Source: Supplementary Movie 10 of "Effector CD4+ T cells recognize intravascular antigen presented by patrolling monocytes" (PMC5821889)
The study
The authors use intravital multiphoton microscopy of glomeruli in anaesthetised mice to ask how effector CD4+ T cells might meet antigen inside blood vessels, and which MHCII-expressing cells could present it.

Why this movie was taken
MHCII is carried by several kinds of blood leukocyte, so a second marker was added to tell them apart. The mouse is MHCII-EGFP (green, cells expressing MHCII). Injected anti-CD11b antibody (red) is used to detect monocytes, though neutrophils and some B cells can also carry CD11b. Qtracker-655 (blue) labels the vasculature. Cells with both green and red can look yellow. After a title card, two panels show the same field: left with all three colours, right apparently without red (panels are not labelled). White arrows point to cells of interest. The printed clock appears to be min:s and ends at 53:00; stacks were usually taken every 30 s. A scale bar is drawn, length not stated. The kidney preparation for this movie is not stated.

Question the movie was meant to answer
How do cells carrying MHCII, CD11b or both behave in the glomerulus over time?

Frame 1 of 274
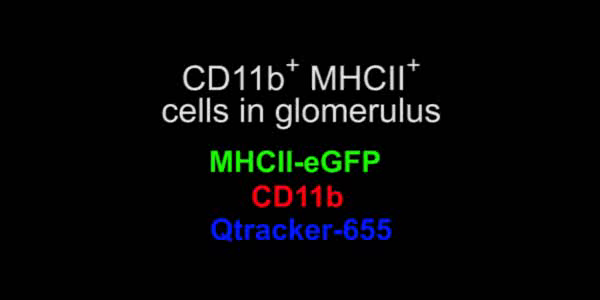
The glomerulus is a tuft of looping capillaries that filters plasma across fenestrated endothelium, basement membrane and podocytes, with mesangial cells holding the loops together. Its capillaries also carry every circulating leukocyte, and earlier intravital work showed that neutrophils and monocytes pause and crawl on this endothelium even in healthy mice. That matters for CD4+ T cells, which recognise antigen only as peptide on MHCII; if MHCII-bearing cells linger in the same capillaries, a T cell could meet antigen without leaving the blood.

Here MHCII-eGFP reports cells able to display antigen, and injected anti-CD11b binds an integrin subunit typical of myeloid cells. A cell with both markers is most likely a monocyte, though some B cells could qualify; MHCII alone would fit a B cell or a dendritic-type cell, and CD11b alone a neutrophil or an MHCII-low monocyte. Qtracker-655 stays in plasma and outlines the perfused lumen, so it can help show whether a cell is inside a vessel. The experiment asks which of these cells stay, crawl or leave.

The movie has so far shown only its title card, naming CD11b+ MHCII+ cells and the three markers, so the state of the tissue, its blood flow and its leukocytes cannot yet be judged.

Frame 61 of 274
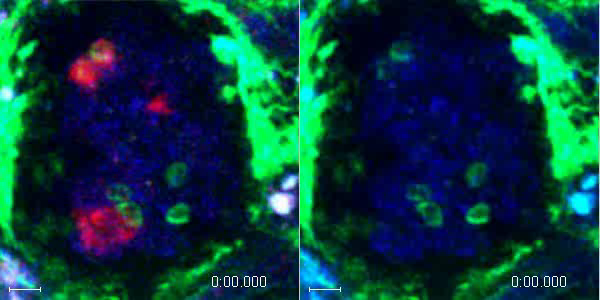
The glomerulus already holds a mixed group of leukocytes at time zero. In the upper tuft, a cell ringed by MHCII-eGFP also carries CD11b, fitting an MHCII+ monocyte, and it touches a CD11b-rich neighbour with much less MHCII. A smaller, irregular cell nearby shows CD11b alone, so it could be a neutrophil or an MHCII-low monocyte. Two rounded cells in the lower tuft show MHCII without clear CD11b, as B cells or dendritic-type cells might. Beside them, a broad CD11b+ patch, probably several cells, partly overlaps MHCII+ cells, so double labelling is uncertain there. The MHCII rings suggest protein at the cell periphery around an unlabelled nucleus.

Qtracker is diffuse across the tuft, consistent with plasma in its capillaries, but too faint to place each cell within a lumen. The dark rim is probably Bowman's space. The intense signal beyond it may combine interstitial MHCII+ cells with tubular autofluorescence. One time point cannot show which cells are crawling or retained.

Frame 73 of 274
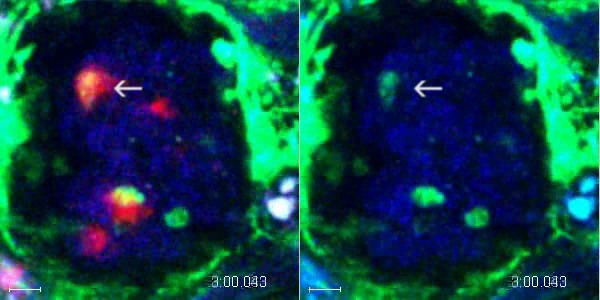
The glomerular capillaries are holding some leukocytes for minutes while others pass through quickly. The arrowed pair in the upper tuft draws together within about a minute into one compact CD11b+ MHCII+ body, then becomes teardrop-shaped while shifting little. This fits adherent myeloid cells, probably including an MHCII+ monocyte, with one creeping over the other, though overlap in depth could make two cells look like one. The small CD11b+ cell changes outline but stays put, as does one MHCII+ CD11b-negative cell lower down.

Its rounded MHCII+ neighbour is gone by 30 s, and the two MHCII+ cells at the CD11b patch are gone by 1:00, carried off by flow or out of focus. The CD11b signal they overlapped remains and resolves into about three cells, so they were probably separate rather than double-labelled. One CD11b+ cell then moves inward to join another, consistent with crawling. A new MHCII signal appears beside them at 2:30 and is bright by 3:00, only partly overlapping CD11b, so contact between cells is as likely as co-expression.

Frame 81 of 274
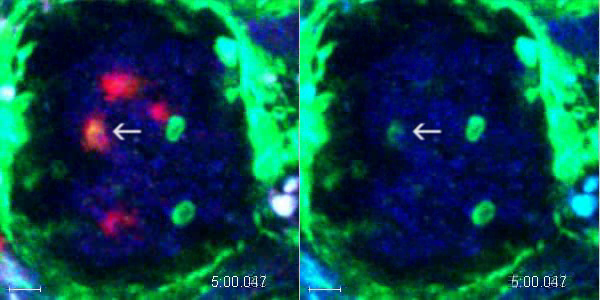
The arrowed MHCII+ CD11b+ cell crawls away from its partner, showing that the compact body was two cells. By 3:30 it has separated, leaving a CD11b+ cell with little MHCII in the upper tuft. It travels a little over one cell diameter along the side of the tuft, mostly in the first 30 s, then slows. Both markers move together through changing outlines, which supports true co-expression and a patrolling monocyte. Its MHCII signal weakens, more likely from a shift in depth than from protein loss within two minutes.

Lower down, the bright MHCII+ cell separates from CD11b by 3:30, dims at 4:00 and is gone by 4:30, so their overlap was contact or stacking. The CD11b+ cells there string out, and only one patch remains at 5:00; the others probably moved on or out of focus.

A new MHCII+ CD11b-negative cell arrives by 4:00 and stays beside the small CD11b+ cell, while the long-resident MHCII+ cell below barely moves.

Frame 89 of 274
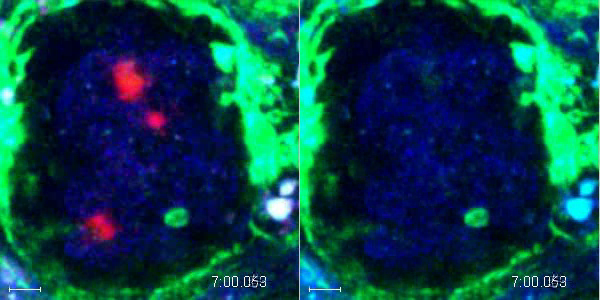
The arrowed MHCII+ CD11b+ cell ends its stay in the tuft abruptly. It has almost stopped crawling between 5:00 and 6:00 and still carries both markers, but by 6:30 it is gone, with no crawling path seen. Detachment of a monocyte into the blood would fit this, since flow could clear it between stacks, although a move out of the imaged depth is possible.

The MHCII+ CD11b-negative cells mostly make brief visits. The one beside the small CD11b+ cell is gone by 5:30, after at least a minute there. Another touches the arrowed cell at 6:00 and disappears with it, and two dim ones appear at 6:30 and are gone by 7:00. The long-resident MHCII+ cell remains, so retention varies even within this marker class.

The upper and small CD11b+ cells persist with small shape changes. Faint MHCII over the upper one at 5:30–6:30 suggests an MHCII-low monocyte, though overlap in depth could explain it. The lower CD11b+ cell shifts slightly toward the edge of the tuft.

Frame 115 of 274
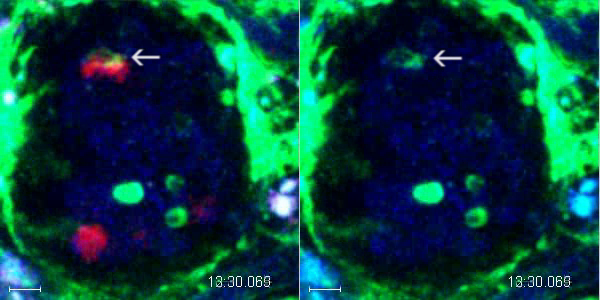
A second MHCII+ CD11b+ leukocyte becomes clear in the upper tuft, within a pair of CD11b+ cells. At 7:30 a large CD11b+ cell without detectable MHCII appears near where the first arrowed cell was lost. By 8:00 it is gone from there and CD11b extends to a faint neighbour of the long-resident upper cell, which it may have joined. The upper cell already carries faint MHCII, and by 9:00 a clear ring overlaps it. That rise is too quick for new synthesis, so the cell changed depth or another MHCII+ cell overlapped it. From 10:00 the arrowed double-positive cell lies beside a CD11b-only one; the two then look like one elongated body, with MHCII along one side at 13:30.

The small CD11b+ cell has left its place by 11:30, after at least 11 minutes. A dimmer CD11b+ cell then lies nearly two small-cell diameters away, and dim CD11b appears beside the lower cell at 12:00–12:30, so it may have moved off through the tuft. Average stays in uninflamed glomeruli are about 3.5 minutes for neutrophils and 17 for monocytes (PMC10909409), which leans toward a monocyte.

MHCII+ CD11b-negative cells arrive in a burst at 7:30–8:30 and leave only the resident by 9:00. At 13:30 a very bright one lies where a dimmer one was at 13:00.

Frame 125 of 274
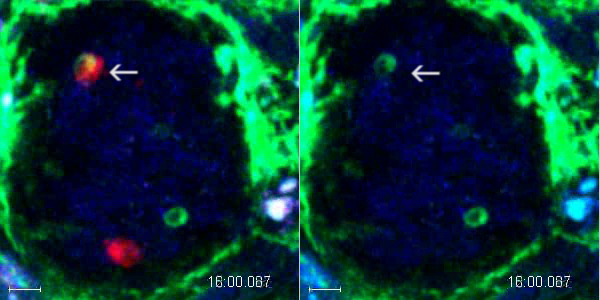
The lower CD11b+ leukocyte crawls along the edge of the tuft, covering about one cell diameter in 2.5 minutes. It extends a narrow protrusion in its direction of travel at 14:30, the body follows by 15:00–15:30, and it rounds up again by 16:00. This stepwise movement fits an adherent cell pulling itself forward, probably on capillary endothelium. Without detectable MHCII, it could be a neutrophil or an MHCII-low monocyte.

The arrowed upper cell contracts from a broad patch into one compact body by 14:30, and an MHCII ring stays with CD11b through 16:00. That strengthens the case for a double-positive monocyte. A second cell may have left or lie beneath it, as CD11b remains offset to one side.

The very bright MHCII+ cell is gone by 14:00. Dimmer MHCII+ cells occupy nearly the same site, clustering at 14:30 and gone by 16:00, perhaps successive passers-by through one capillary segment. The long-resident MHCII+ cell still holds its place.

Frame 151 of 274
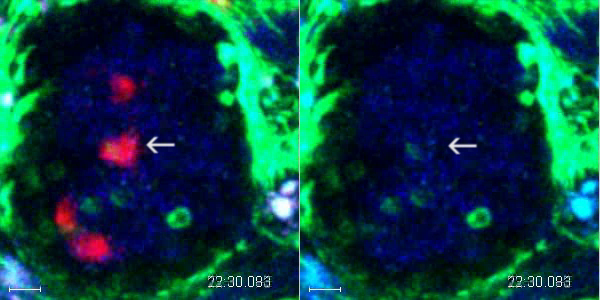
The arrowed CD11b+ cell switches from dwelling to sustained crawling, travelling about three cell diameters from the upper tuft into its centre in 6.5 minutes while it rounds, stretches and spreads. Some MHCII travels with it, supporting a double-positive monocyte. Its MHCII ring fades to a small patch by 19:00, however, while CD11b stays strong, so depth alone is a poor explanation; an overlapping MHCII+ cell may have contributed to the earlier ring.

The lower CD11b+ cell moves toward the resident MHCII+ cell until 18:00, then turns back, covering about two cell diameters and touching another CD11b+ cell by 22:30. That reversal argues against passive drift in one direction with flow and fits patrolling on endothelium. Its smaller neighbour appeared at 18:30, and another CD11b+ cell appears in the upper tuft at 21:00.

MHCII+ CD11b-negative cells show at one central site at 16:30, 17:30 and 18:30 but not in between, with no CD11b+ cell beside them. Either one cell shifts in depth, or successive cells pause at the same point of a capillary. Another lies at the arrowed cell's front at 21:00 and 21:30 and is gone by 22:00, probably a chance encounter. The resident MHCII+ cell stays put.

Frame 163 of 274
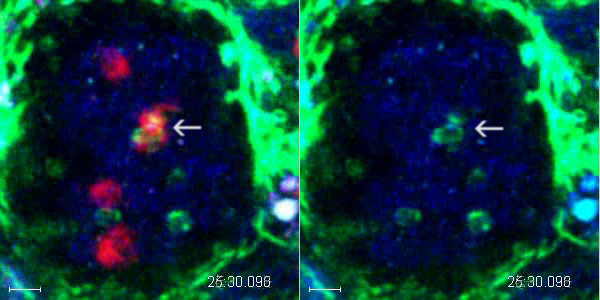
The arrowed CD11b+ leukocyte crawls another cell diameter or so through the centre of the tuft and becomes part of a multicellular contact. A small MHCII patch moves with it, supporting at least low co-expression; a concentrated internal MHCII pool is one possible explanation. An MHCII ring without clear CD11b lies beside it from 23:30 to 25:00, and a second CD11b+ lobe appears at 24:00, either a neighbour or a protrusion. By 25:30 MHCII and CD11b overlap broadly, so the extra MHCII probably comes from a cell touching or overlying it, not from new synthesis.

The smaller of the two lower CD11b+ cells leaves its partner and crawls inward by more than one cell diameter, while the larger shifts less along the lower edge; an MHCII+ cell lies between the two at 25:30. The upper one creeps more slowly. Bright MHCII+ cells appear at 23:00 and 23:30 and are each gone by the next time point, while the resident stays.

Outside the tuft, a CD11b+ MHCII+ cell travels steadily about three diameters with both markers together, fitting a migrating monocyte, though its compartment is unclear.

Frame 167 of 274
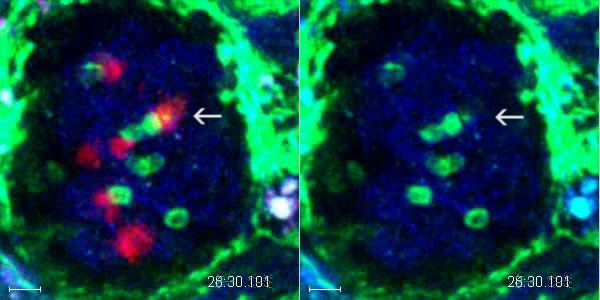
The arrowed cluster opens into separate cells, as MHCII+ CD11b-negative leukocytes become more numerous in the tuft. By 26:00 a smaller CD11b+ cell is distinct from the arrowed one, so the second lobe seen earlier was probably a neighbour. By 26:30 two MHCII+ cells lie in a row between them. Most of the cluster's MHCII therefore came from touching or overlying cells; the arrowed cell, which advances by less than one diameter, retains only a faint signal of its own.

The row suggests leukocytes in single file along a narrow capillary segment, perhaps slowed by the adherent CD11b+ cells, although the lumen is not resolved. More MHCII+ cells lie just below, beside the lower CD11b+ cells, and by 26:30 against the upper one. Arrival within 30–60 s fits delivery by blood. Such contacts could be crowding alone and do not show signalling.

The resident MHCII+ cell stays, while another CD11b+ cell appears on the opposite side of the tuft.

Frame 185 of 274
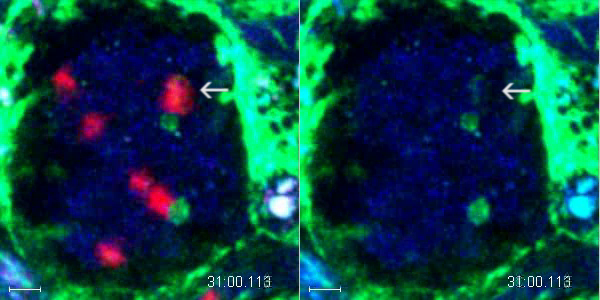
The MHCII+ crowd proves temporary, while CD11b+ cells stay and crawl in separate directions. The row beside the arrowed cell has broken up by 27:00, and by 29:30 most MHCII+ CD11b-negative visitors are gone, as expected if blood flow clears weakly held cells. The arrowed cell creeps outward by less than one diameter and keeps a small, faint MHCII patch even when isolated, favouring an MHCII-low monocyte. A bright MHCII+ cell touches it at 30:00; a dim one at 31:00 could be the same cell or a successor.

One lower CD11b+ cell crawls over one diameter to the resident MHCII+ cell and overlaps it at 30:00. They are distinguishable side by side at 31:00, so this was contact, with no sign of antigen exchange. The other lower cell crawls toward the tuft's edge, and the upper two touch and then part. Such divergent paths fit patrolling rather than shared drift.

Outside the tuft, a CD11b+ cell migrates steadily along its border, with MHCII evident only briefly, so its identity is uncertain.

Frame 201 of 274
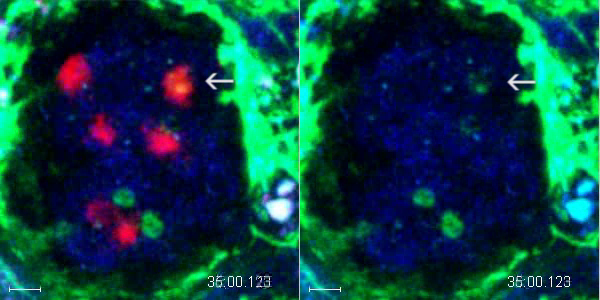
The long-resident MHCII+ CD11b-negative cell finally appears to leave its site. A neighbour joins it at 32:00, it shifts inward by about two-thirds of a diameter by 33:00, and at 33:30 only a dim irregular signal remains where the neighbour was, with none at 34:00. Thus even prolonged retention seems reversible, perhaps through weakened adhesion, though a depth shift is possible. Two MHCII+ cells lie lower in the tuft at 35:00; one could be the resident after moving, or both could be new arrivals.

The CD11b+ pair beside it merges at 31:30–32:00, then separates, and one cell crawls inward by about two diameters. MHCII+ cells meet it at nearly every time point: on one side at 33:00, overlapping it at 33:30, on the other side at 34:00 and back on the first side at 34:30. These could be one cell sliding to and fro or, more simply, several passing in turn; antigen exchange is not shown. The other CD11b+ cell overlaps an MHCII ring at 32:30–33:00, but they are apart by 33:30, so this too was contact.

The arrowed cell creeps only slightly. Its faint MHCII persists as a ring or patch, mostly without a touching MHCII+ cell, strengthening the case for an MHCII-low monocyte. A large CD11b+ cell appears in the upper tuft at 35:00.

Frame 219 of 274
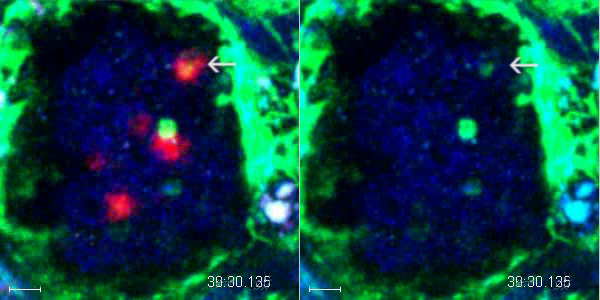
The central CD11b+ leukocyte stays almost in place while MHCII+ cells meet it one after another. Two touch it at 36:30, one at 37:30, one at 38:30 and a bright one at 39:30; none shows that antigen is being passed. Several of these stops fall close to the site where MHCII+ cells paused at 16:30–18:30 with no CD11b+ cell beside them, so a shared capillary path could bring the cells together without the adherent cell slowing them. Similar brief visits occur at the upper CD11b+ cell at 35:30–36:00 and over a lower one at 36:30, whose CD11b remains after the MHCII has gone, so these too were overlaps. An oval MHCII+ cell is clear at 37:00, missing at 37:30 and back in the same place at 38:00, either one cell shifting in depth or a second stopping at the same point.

The small CD11b+ cell stretches by 36:30 and resolves into two diverging pieces by 37:00, more likely two cells parting, or one spanning several depths, than division. A lower CD11b+ cell crawls across the lower tuft by over one diameter until 37:30, then turns back by at least as much, as patrolling cells do. The upper CD11b+ cell vanishes between 38:00 and 38:30, suggesting release into flow. The arrowed cell creeps toward the tuft's edge, with faint MHCII persisting.

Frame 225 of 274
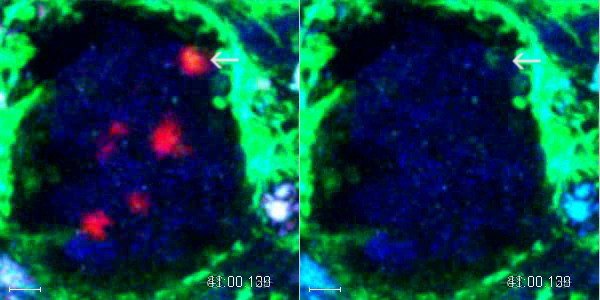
The MHCII+ CD11b-negative visitors have left the tuft, while the CD11b+ cells stay and keep crawling. The bright MHCII+ cell touching the central CD11b+ cell is gone by 40:00, along with the dim one below. None clearly replaces them by 41:00, so their supply is intermittent. The central CD11b+ cell shows no lasting MHCII signal, giving no evidence of transfer during contact.

The lower CD11b+ cell crawls outward by about one diameter with a changing, lobed outline. At 40:30 a smaller CD11b+ cell appears just behind it, and the two are farther apart by 41:00. It may have emerged from beneath, though a slight depth shift could have revealed it. Two dim CD11b+ cells converge from opposite sides until nearly touching, again favouring active crawling over shared drift.

The arrowed cell barely advances. Its MHCII remains faint and is weakest at 41:00, with no other MHCII+ cell touching it, consistent with an MHCII-low monocyte.

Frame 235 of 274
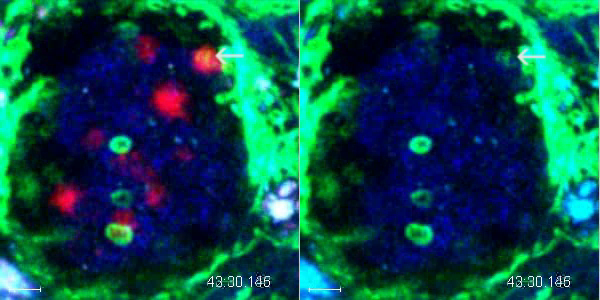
MHCII+ cells return in short bursts, while the CD11b+ cells keep crawling in separate directions. Three MHCII+ cells appear by 41:30, one over the central CD11b+ cell, and all are gone or barely detectable at 42:00. A bright one touches that cell at 42:30, lies just behind it at 43:00 and is no longer there at 43:30, when three others occupy the lower tuft. This turnover again fits delivery and clearance by blood. The central CD11b+ cell is left without detectable MHCII, so the contact shows no lasting transfer.

After its long dwell, the central cell crawls just over one diameter toward the upper tuft, mostly by 42:30, while the lower one moves outward by a similar distance. The lowest MHCII+ cell at 43:30 has CD11b inside its ring and a CD11b+ neighbour, so it could be a monocyte or an overlap. Another CD11b+ cell appears in the upper tuft.

The arrowed cell reaches the tuft's edge, and its faint MHCII recovers from the 41:00 low, suggesting that dip was not loss of expression.

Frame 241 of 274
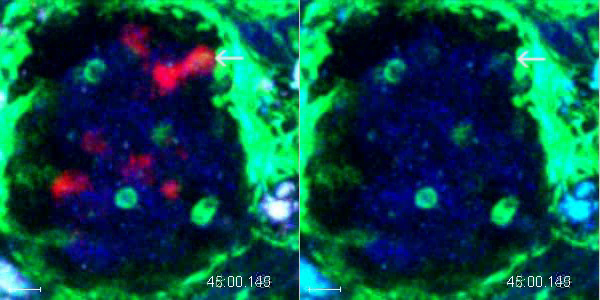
The arrowed, MHCII-low CD11b+ cell is drawn into contact with the central CD11b+ cell, which crawls nearly one diameter toward it. By 44:30 a narrow CD11b+ bridge joins them, thickening by 45:00 as the arrowed cell elongates inward. The bridge is probably a protrusion between adherent cells, and crowding along one capillary could explain the contact as well as recruitment. A third CD11b+ cell almost touches the central one at 44:30, then draws away. MHCII stays faint and confined to the arrowed cell, so contact shows no transfer.

The lowest MHCII+ cell and its CD11b+ neighbour are gone by 44:00, leaving monocyte or overlap unresolved. One MHCII+ CD11b-negative cell, however, holds its site for 1.5 minutes while brightening and rounding. An MHCII+ pair beside the lower CD11b+ cells shifts toward the tuft's edge and tightens, so that at 45:00 a bright body with a smaller lobe remains, probably two cells partly stacked. A new MHCII+ ring in the upper tuft could be the cell previously at the tuft's margin, or a fresh arrival.

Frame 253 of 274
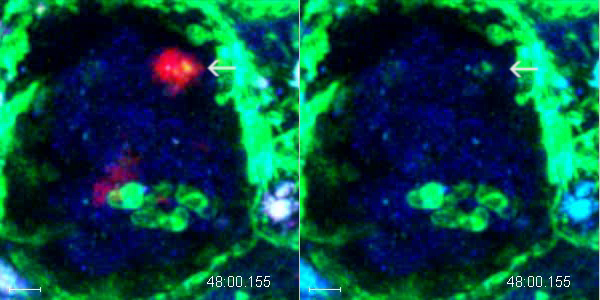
MHCII+ CD11b-negative leukocytes pile up in the lower tuft, the densest gathering so far. At 46:00 only two are clear there; by 47:00 at least three crowd around the long-lasting one near the tuft's margin, and by 48:00 about six form a curved double row reaching the round MHCII+ cell. That cell kept its site until at least 47:30. Thin rims around large unlabelled centres would suit B cells. Slowed flow in one capillary loop, perhaps behind adherent cells, could cause the jam, though mutual adhesion is possible. Other MHCII+ cells still come and go within 30 s, so the slowing is probably local.

The lower CD11b+ cells crawl together, one moving inward by over one diameter to touch the round MHCII+ cell. The small CD11b+ cell is lost in the crowd.

The arrowed and central CD11b+ cells draw into one compact body by 47:00. Faint MHCII remains a small patch on the arrowed side, again without visible transfer.

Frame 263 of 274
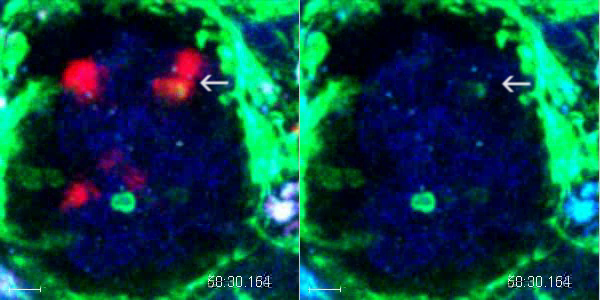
The jam of MHCII+ CD11b-negative cells clears within 90 seconds, so it was a brief hold-up. The cluster is loosening at 48:30, four separate rings lie scattered at 49:00, and only one remains at 49:30. Such clean separation argues against firm mutual adhesion and favours transient slowing of flow in one loop. A row of MHCII+ cells reappears there at 50:00, leaving one by 50:30, probably new arrivals along the same capillary path.

A large CD11b+ cell without detectable MHCII appears across the upper tuft by 48:30 and stays for two minutes, as if arrested from blood, although a depth shift could have revealed it. The lower CD11b+ string opens into three cells, the outermost edging outward.

The arrowed pair stretches and parts into two lobes. The faint MHCII goes with the inner one, while the outer lacks it. The cells may have slid past each other; after several minutes of contact, MHCII has still not visibly spread to both.

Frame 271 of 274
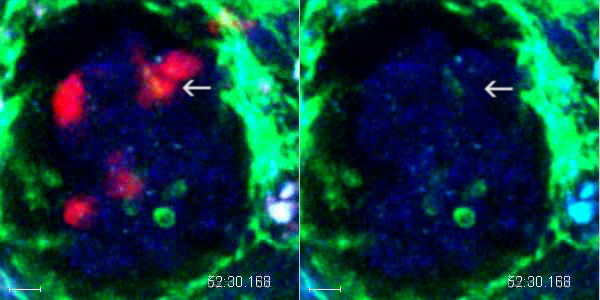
The two kinds of leukocyte keep their different tempos to the end: CD11b+ cells stay and creep, while MHCII+ CD11b-negative cells mostly pass through. An MHCII ring appears below the arrowed pair at 51:00. By 51:30 that site is empty and an MHCII+ cell touches the dim central CD11b+ cells, perhaps the same one carried onward, but it is gone by 52:00. The bright lower MHCII+ cell holds its site for at least a minute, dims at 52:00 and has left it by 52:30, when a ring lies over one diameter away. It may have been released, or replaced by a new arrival.

The large upper CD11b+ cell elongates and slides under one diameter along the tuft's edge, fitting a crawling, adherent neutrophil or MHCII-low monocyte.

The arrowed pair stays in contact. Its inner cell extends a protrusion by 52:30, with faint MHCII streaking toward it, while the outer cell still lacks MHCII. Outside the tuft, CD11b signal appears along the border by 51:30, partly overlapping MHCII.

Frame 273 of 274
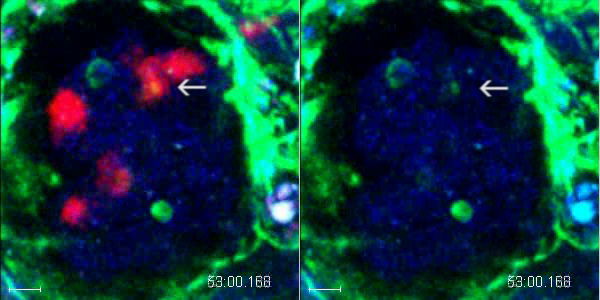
The two tempos hold to the last time point: most MHCII+ CD11b-negative cells turn over within 30 s, while CD11b+ cells stay and change shape. By 53:00 a new MHCII ring without CD11b sits between the large upper CD11b+ cell and the arrowed pair, while the dim MHCII+ cell beside the bright lower one has gone, again consistent with delivery and clearance by blood. The bright cell itself holds its new site, its ring now a filled disc, probably because the optical section cuts it at another level.

The large CD11b+ cell rounds up almost in place. The arrowed pair remains joined, and the inner cell's MHCII streak shortens to a small patch, still absent from its partner. If the arrows have followed one cell, it has now stayed more than 43 minutes, far longer than the average of about 3.5 minutes for neutrophils and 17 for monocytes in uninflamed glomeruli (PMC10909409). This favours a lingering MHCII-low monocyte over a neutrophil. Such cells have the dwell time to present antigen to a passing T cell, but this movie shows no T cells and no presentation.

Outside the tuft, the elongated CD11b+ signal shifts away from the border, probably a migrating cell.

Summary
Glomerular capillaries carry leukocytes past the filtration surface, and adhesion helps decide which ones linger. CD11b+ cells mostly stayed for minutes and crawled, stretching, rounding and sometimes reversing, as at 16:00–22:30. An arrowed MHCII+ CD11b+ cell separated from a partner by 3:30, crawled, and was gone by 6:30. A second, arrowed from 9:30, dwelled, crossed the tuft at 16:00–26:30, reached its edge by 43:30 and was paired with another CD11b+ cell at 53:00, more than 43 minutes in all. Its early MHCII ring probably included an overlapping cell; later it kept only a faint patch, fitting an MHCII-low monocyte. Of roughly 100 appearances of MHCII+ CD11b-negative cells, about three-quarters were seen at a single time point, as expected if blood delivers and clears them. One cell held its site for about 33 minutes, six or seven others seemed to stay 1.5–5 minutes, and a cluster jammed briefly at 46:00–49:30. CD11b+ cells touched many of these visitors, but MHCII did not visibly spread between them. Qtracker was too diffuse to show each cell's lumen.

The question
The movie answers this partly. MHCII+ CD11b+ cells were few; they dwelled and crawled for minutes, probably as patrolling monocytes (3:00–6:00, 16:00–31:00, 43:30, 53:00). In uninflamed glomeruli monocytes stay about 17 minutes on average and neutrophils about 3.5 (PMC10909409), so the long stay of the second arrowed cell favours a monocyte. CD11b+ cells without detectable MHCII behaved similarly and could be neutrophils or MHCII-low monocytes (16:00–22:30, 31:00). MHCII+ CD11b-negative cells, perhaps B cells or dendritic-type cells, mostly passed through quickly (26:00–27:00, 41:30–43:30), with exceptions. In the paper's separate B-cell movie, B220+ cells also made brief visits while one kept its site for about ten minutes, so both behaviours suit B cells. Many apparent double-positives proved to be contacts (4:30, 31:00, 33:30), and the bright lower cell at 43:30 stayed unresolved. Thirty-second sampling, depth shifts and few double-positive cells limit certainty. Blocking CD11b shortens monocyte dwell and path in these capillaries (PMC5742122), so the injected antibody could itself alter behaviour. Antigen presentation was not tested, and no T cells are labelled.

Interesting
1. MHCII+ CD11b-negative cells stopped again and again at the same points. Two sites, one central and one in the lower tuft, were each filled about 19 separate times, against a median of about four across the tuft, sometimes with no CD11b+ cell nearby. The curved double row at 48:00 reached the lower one. A narrow or branching capillary segment could hold cells there, which would also explain many contacts with CD11b+ cells. I am confident that the sites recur, unsure of the cause. Fast line scans of plasma and red-cell flow through mapped loops, with and without CD11b+ cell depletion, would test it.

2. The arrowed cell's MHCII became a small patch, unlike the rings on CD11b-negative cells. It could be an internal MHCII pool, low expression or material picked up from another cell. Confidence is moderate for the patch, low for the cause. Surface MHCII staining at higher resolution, plus chimeras in which only some cells carry MHCII-eGFP, would help.

3. CD11b+ cells repeatedly paired, notably from 44:30, when a bridge joined the arrowed and central cells. This could be recruitment or chance crowding along shared capillary paths. Contact is fairly secure, attraction uncertain. Comparing tracks with randomised paths along mapped capillaries, then blocking chemokine receptors, would separate these.

